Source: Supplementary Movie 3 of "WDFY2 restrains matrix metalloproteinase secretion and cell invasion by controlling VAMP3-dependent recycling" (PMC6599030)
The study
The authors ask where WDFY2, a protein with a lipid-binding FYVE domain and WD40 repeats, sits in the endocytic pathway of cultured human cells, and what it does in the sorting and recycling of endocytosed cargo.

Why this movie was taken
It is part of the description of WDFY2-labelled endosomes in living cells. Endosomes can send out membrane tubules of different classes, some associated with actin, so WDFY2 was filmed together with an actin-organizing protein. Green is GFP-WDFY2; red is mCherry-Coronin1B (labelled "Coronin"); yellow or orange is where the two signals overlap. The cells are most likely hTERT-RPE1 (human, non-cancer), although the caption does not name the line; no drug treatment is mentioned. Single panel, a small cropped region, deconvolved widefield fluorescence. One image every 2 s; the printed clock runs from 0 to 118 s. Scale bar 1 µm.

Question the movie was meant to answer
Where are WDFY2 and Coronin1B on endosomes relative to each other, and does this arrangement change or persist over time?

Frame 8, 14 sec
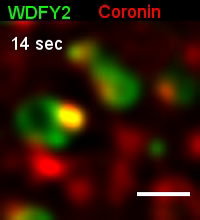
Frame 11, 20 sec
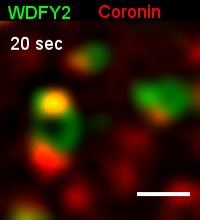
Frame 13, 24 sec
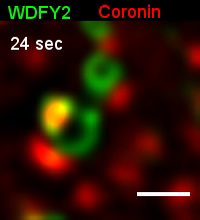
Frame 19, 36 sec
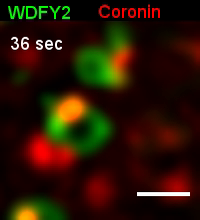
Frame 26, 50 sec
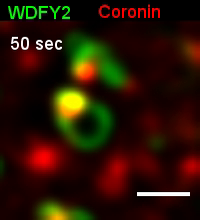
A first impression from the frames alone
One persistent actin-bearing site extends membrane repeatedly without a visible release. Seen: WDFY2 extends beyond Coronin1B from the same site at 8-10 s, as a bulb at 48 s and as a stretched tubule at 52-58 s. Each time a compact domain or an attached-looking bulb is present afterwards, and Coronin1B stays at the base or neck. Inference: the site could be a stable platform on which many tubules fail and retract, with actin holding the neck or restraining scission. Established: actin and coronin have been linked to endosomal bud necks and fission, so repeated non-release would be informative. The 2 s interval and single plane could hide carriers.

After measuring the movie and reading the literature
An endosome tubule extends, pulls back, extends again
On one sorting compartment in one living cell, a spot marked by the actin-organizing protein Coronin1B carried a membrane finger that clearly lengthened twice within a minute, and both times its WDFY2 signal returned without a detectable large loss.

What is untested comes first. This movie has no perturbation, no cargo, one plane and a 2 s interval, so it cannot say whether actin holds the tubule or whether small carriers leave.

Endosomes return cargo to the cell surface through membrane tubules; some are held for longer by actin and are thought to act as sorting platforms. The first reader saw one Coronin1B-marked site extend membrane three times without visible release. Two of the three extensions are clear, on one endosome in one movie; the bulb at 48 s is weak.

A single WDFY2-rich Coronin1B patch was followed for 43 frames, through one fast turn at 18-22 s. From it the outer WDFY2 part reaches about 0.95 um from the ring centre at 10-12 s and is compact by 14 s. At 56 s a thin tip lies at 1.13 um, at 58 s a ball sits at 0.92 um beyond a mainly red stalk, and by 62 s it is back against the ring.

Does the tip leave? At 10 s and 58 s it holds about 31% of the endosome's WDFY2. The total is 275k at 10 s and 286k at 20 s; 277k at 56 s and 284k at 62 s. Loss of the whole outer part is therefore unlikely. Smaller losses are not excluded: the first event dips by 11% at 16 s, and falls 6-16% from 6 to 20 s depending on display gamma; the thin tip at 56 s holds only 13%. In Movie 5, where a carrier visibly breaks off, the parent loses 31%, although the same measure also fell briefly when a thin neck dimmed. Movie 1 gives one further withdrawal without a Coronin label, in an endosome whose signal drifts. Scission with immediate re-fusion, and partial tilt, remain possible.

Coronin sits at the base or neck during the extensions, but from 60 to 80 s the bulb lies beside it and then spreads into the rim.

The source paper already calls these tubules long-lived and Coronin1B-based, and finds longer tubules when actin is disrupted. The nearest study shows a stable coronin domain at the bud neck, reports that only 39% of buds divide in two minutes with coronin restored, and asks whether one domain can support several rounds. It also finds that coronin promotes fission, which argues against coronin as a simple brake. Non-release over a minute is thus ordinary. What remains is one example of two rounds of extension and withdrawal, worth counting across many endosomes.

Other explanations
1. Scission each time, then a new bulb. For: little green in the neck at 58 s; WDFY2 could be replenished from cytosol; event 1 has a modest decline. Against: no 30% step loss, and the 58 s ball is followed back to the ring. About 8%.

2. Scission then re-fusion between 58 and 60 s (kiss-and-run). Conserves mass, so not excluded; the red stalk joining ball and ring at 58 s favours continuity. About 7%.

3. Mostly tilt through the focal plane. For: dip and recovery at 14-20 s, and Coronin lying over the ring at 102-106 s. Against: the event 2 ball stays bright throughout. About 10%.

4. Contact with or transfer to the neighbour at 12 s, or channel lag and deconvolution shaping the images. One frame only for the strand; lag cannot make a 1.13 um tip that comes back. About 5% together.

5. On cause: actin restraining scission. For: in the source, Latrunculin B gives hyper-tubulation and loss of large fragments. Against: loss of type I coronins lowers fission about threefold. Not tested in this movie.

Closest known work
PMC9274145 (opened, selected passages), nearest: a stable actin/ARP2/3/Coronin 1C domain at the late-endosome bud neck stays on the endosome after fission. In 2-min movies at 2-s intervals 39% of FAM21-positive buds divide with COR1C rescue and about 10% without type I coronins. Buds that do not divide are therefore common. The authors ask whether 'multiple rounds of bud formation can occur from a single stable actin/ARP2/3/COR1C domain'. What is left as new: one WDFY2 endosome with Coronin1B on which two rounds of extension and withdrawal are seen; no such rounds were found in the passages read.

PMC6599030 (source, opened): long-lived Coronin1B-based WDFY2 tubules; no retraction cycle found.

PMC5412567 (not opened, search abstract): ER contacts drive tubule fission.

PMC9359993 (not opened, search abstract): kiss-and-run at sorting endosomes; relevant to rival 2.

Puthenveedu et al., Cell 2010 (cited in the review file for long-lived tubules): not found in the open set, not read; it could already show retraction.

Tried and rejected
Automatic masks lost the tip at 10, 56 and 58 s, so basins were summed by hand; the keep rule failed again at 56 s. The 48 s bulb was not counted as a full extension. The fall and return of Coronin at 54-82 s is reported but not claimed, as red clips and the site moves. The 12 s strand is one frame. After 84 s a green tip is again seen beyond Coronin (86-98 s), but the site crosses the ring at 102-106 s and its ending cannot be scored. Movie 1 mass drifts and is not used as proof of conservation. Movies 2 and 4 were viewed too sparsely to score.

